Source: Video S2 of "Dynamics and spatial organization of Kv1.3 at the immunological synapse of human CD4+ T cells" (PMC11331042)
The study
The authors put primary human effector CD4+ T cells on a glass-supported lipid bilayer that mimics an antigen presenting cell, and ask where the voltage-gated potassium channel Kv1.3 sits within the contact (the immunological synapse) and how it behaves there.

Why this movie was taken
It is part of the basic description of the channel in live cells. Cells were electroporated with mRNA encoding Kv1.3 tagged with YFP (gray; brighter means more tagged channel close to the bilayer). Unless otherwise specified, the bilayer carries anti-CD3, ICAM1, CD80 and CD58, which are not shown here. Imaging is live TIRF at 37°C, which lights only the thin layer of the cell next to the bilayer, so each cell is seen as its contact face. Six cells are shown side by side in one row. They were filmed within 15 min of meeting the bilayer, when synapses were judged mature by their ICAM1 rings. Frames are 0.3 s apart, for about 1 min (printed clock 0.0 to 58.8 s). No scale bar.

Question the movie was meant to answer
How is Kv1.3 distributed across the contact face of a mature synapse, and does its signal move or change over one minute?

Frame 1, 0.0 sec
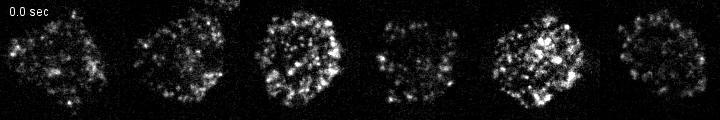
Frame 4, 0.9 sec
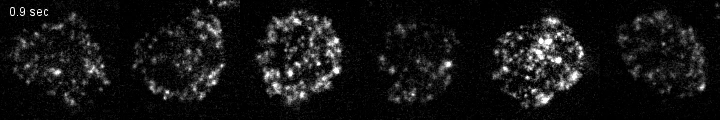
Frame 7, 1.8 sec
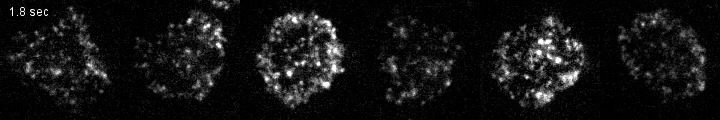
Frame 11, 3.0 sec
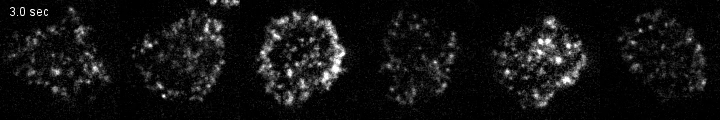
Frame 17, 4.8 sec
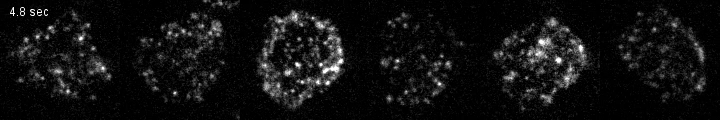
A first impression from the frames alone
One inner Kv1.3 punctum lasts the full minute, nearly vanishing and recovering at the same site. Seen: the punctum recurs at essentially one site in the sampled frames from 0.0 to 58.8 s while the nearby margin is rebuilt many times. Notes record dips at 24.0, 26.1, 27.6 and 29.1 s and a near loss at 44.4 s, each followed by recovery. The first four dips are about 1.5-2 s apart, which might be a rhythm, though four events could be chance. Recovery rules out bleaching as the sole cause. Inference: a held vesicle or membrane pit bobbing in the evanescent field, or a scaffolded site that loses and recaptures channel. These differ: bobbing keeps channel number constant, whereas recapture means a fixed docking site outlives its contents.

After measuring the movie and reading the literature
One parked channel spot flickers but never vanishes
In one T cell a bright spot of the potassium channel Kv1.3 stays at almost the same place for a minute while its brightness slowly wanders, as it also does in at least two other inner spots, but it never disappears and shows no detectable rhythm.

What this movie cannot test comes first: with one colour and one TIRF angle, depth, channel number and fluorophore state cannot be separated, so the cause is open.

What is seen is a bright inner Kv1.3 spot in the fifth cell that is found in 197 of 197 frames while the ring rearranges around it; randomly rotated frames give chance links of at most 32. It drifts smoothly by about 0.24 um. It lies to the right of centre at about half the radius, not on the lower flank.

The dramatic parts do not hold. None of the five quoted dips stands out from the spot's own frame-to-frame scatter (12-38% deep, z no beyond -2.4), although I could not fix how much of that scatter is photon noise. At 44.4 s the spot is still there (81 against 131), a moving fit finds it throughout, and no frame falls below 20% of trend. No rhythm was detected (p 0.67). Clipping at 255 hides part of the early variation.

A slower, reversible wander is real: 0.73 of trend at frame 90 and 1.28 at frame 112, p about 0.005 each. It appears in six of seven overlapping windows but not in the last, which contains the 44.4 s dip. It is not shared with the cell or its surroundings. So the first reader is right that bleaching is not the sole cause, but reversible dark states are not bleaching and remain possible.

The spot is not unusual in wandering. Of seven inner puncta with usable tracks in four cells, three (cells 1, 3 and 5) have both a significant trough and peak, and five have a trough. All seven are autocorrelated, but so are five of six empty positions, more weakly, so that count alone proves little. Other puncta vary proportionally more than this one. In the mature-synapse movie a parked particle outside the cell varies by 15%, a caution about fast flicker. Persistence in that movie is only weakly supported, and its slower steps cannot test the wander.

The source paper already reports slow, confined central Kv1.3 clusters and suggests clathrin-linked internalisation; Fig. 2C projects this movie and Figs 3 and 5 report averages or regions. I found no single-spot brightness trace. Fluctuating cargo at long-lived clathrin structures is known elsewhere. What remains is a minor new case: modest reversible brightness wander of some confined Kv1.3 puncta, cause untested.

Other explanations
Shares below are for the main cause of the slow wander and are judgement, not measurement.
1. Fixed site losing and recapturing channel (about 35%). For: reversible wander at one place; such co-fluctuation is known at long-lived clathrin structures. Against: the spot never empties (0/197 frames below 20% of trend), so "a docking site that outlives its contents" is not shown.
2. Vesicle or pit bobbing in the evanescent field (about 30%). For: in f61-120 width does not follow brightness (r -0.03). Against: rival 1 within an unresolved spot predicts the same; one angle cannot decide.
3. YFP dark states, bleaching and camera statistics (about 20% for the slow part, more for the fast part). For: after f120 most variance is white (white sd 21, correlated 11), and a parked particle outside the cell in mmc5 varies by 15% with acf 0.31 (n=1, different movie and identity). Against: independent photon noise cannot give the f90 trough and f112 peak.
4. Extracellular vesicle or debris on the bilayer (about 10%). For: Kv1.3 is found in vesicles (Fig. 6). Against: drift and wander, neither decisive.
5. Focus, laser or whole-contact motion (under 5%). Against: no correlation with cell means; slow correlation with five other well-tracked puncta is -0.42, 0.04, 0.08, 0.17, 0.21. The -0.42 is with a spot in a different cell and has the wrong sign.
6. Successive unrelated puncta (under 5%). Against: smooth track, chance-link control.

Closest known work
Nearest: PMC11331042 (opened, source): same slow, confined central Kv1.3 clusters, scored by speed, displacement and confinement. What is left as new is only that some of these clusters wander reversibly in brightness (3 of 7 tested), cause unknown.
PMC5511353 (opened, passages): long-lived clathrin structures where receptor and clathrin signals co-fluctuate, and cites non-terminal scission there; same behaviour in kind, different cells and cargo, with a second colour this movie lacks.
PMC13222920 (opened, passages): same set-up and tracking for wild-type and non-palmitoylated Kv1.3; links central accumulation to palmitoylation and removal; no single-spot brightness trace in the passages read.
PMC8952507 (opened, passages): Kv1.3 mobility by FCS in Jurkat synapses; not individual puncta.
PMC9963302 (opened, passages): clathrin in uptake and vesicle release of TCR at the synapse; different cargo.
PMC3062526 and PMC7614748 (search abstracts only, not opened): scission assay at clathrin spots; TCR ectosomes.

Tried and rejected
Periodicity: not detected. Focus or common motion: no support. Loss at f149-151: partly a fixed-window effect of about 0.7 px displacement. Checkerboard pixel split for photon noise: rejected, because empty positions also gave near-full correlation between halves (9.9 against 9.4). Tracks that jumped to neighbours (c4a, c5A, c6a; c5A) were dropped from all counts. Tracks listed for cell 1 at y below 15 are the clock lettering, and most long "tracks" in mmc4 are the channel label; ignored. One retained spot, c2a, is weak (11 frames below 20% of trend, 1.07 px step).

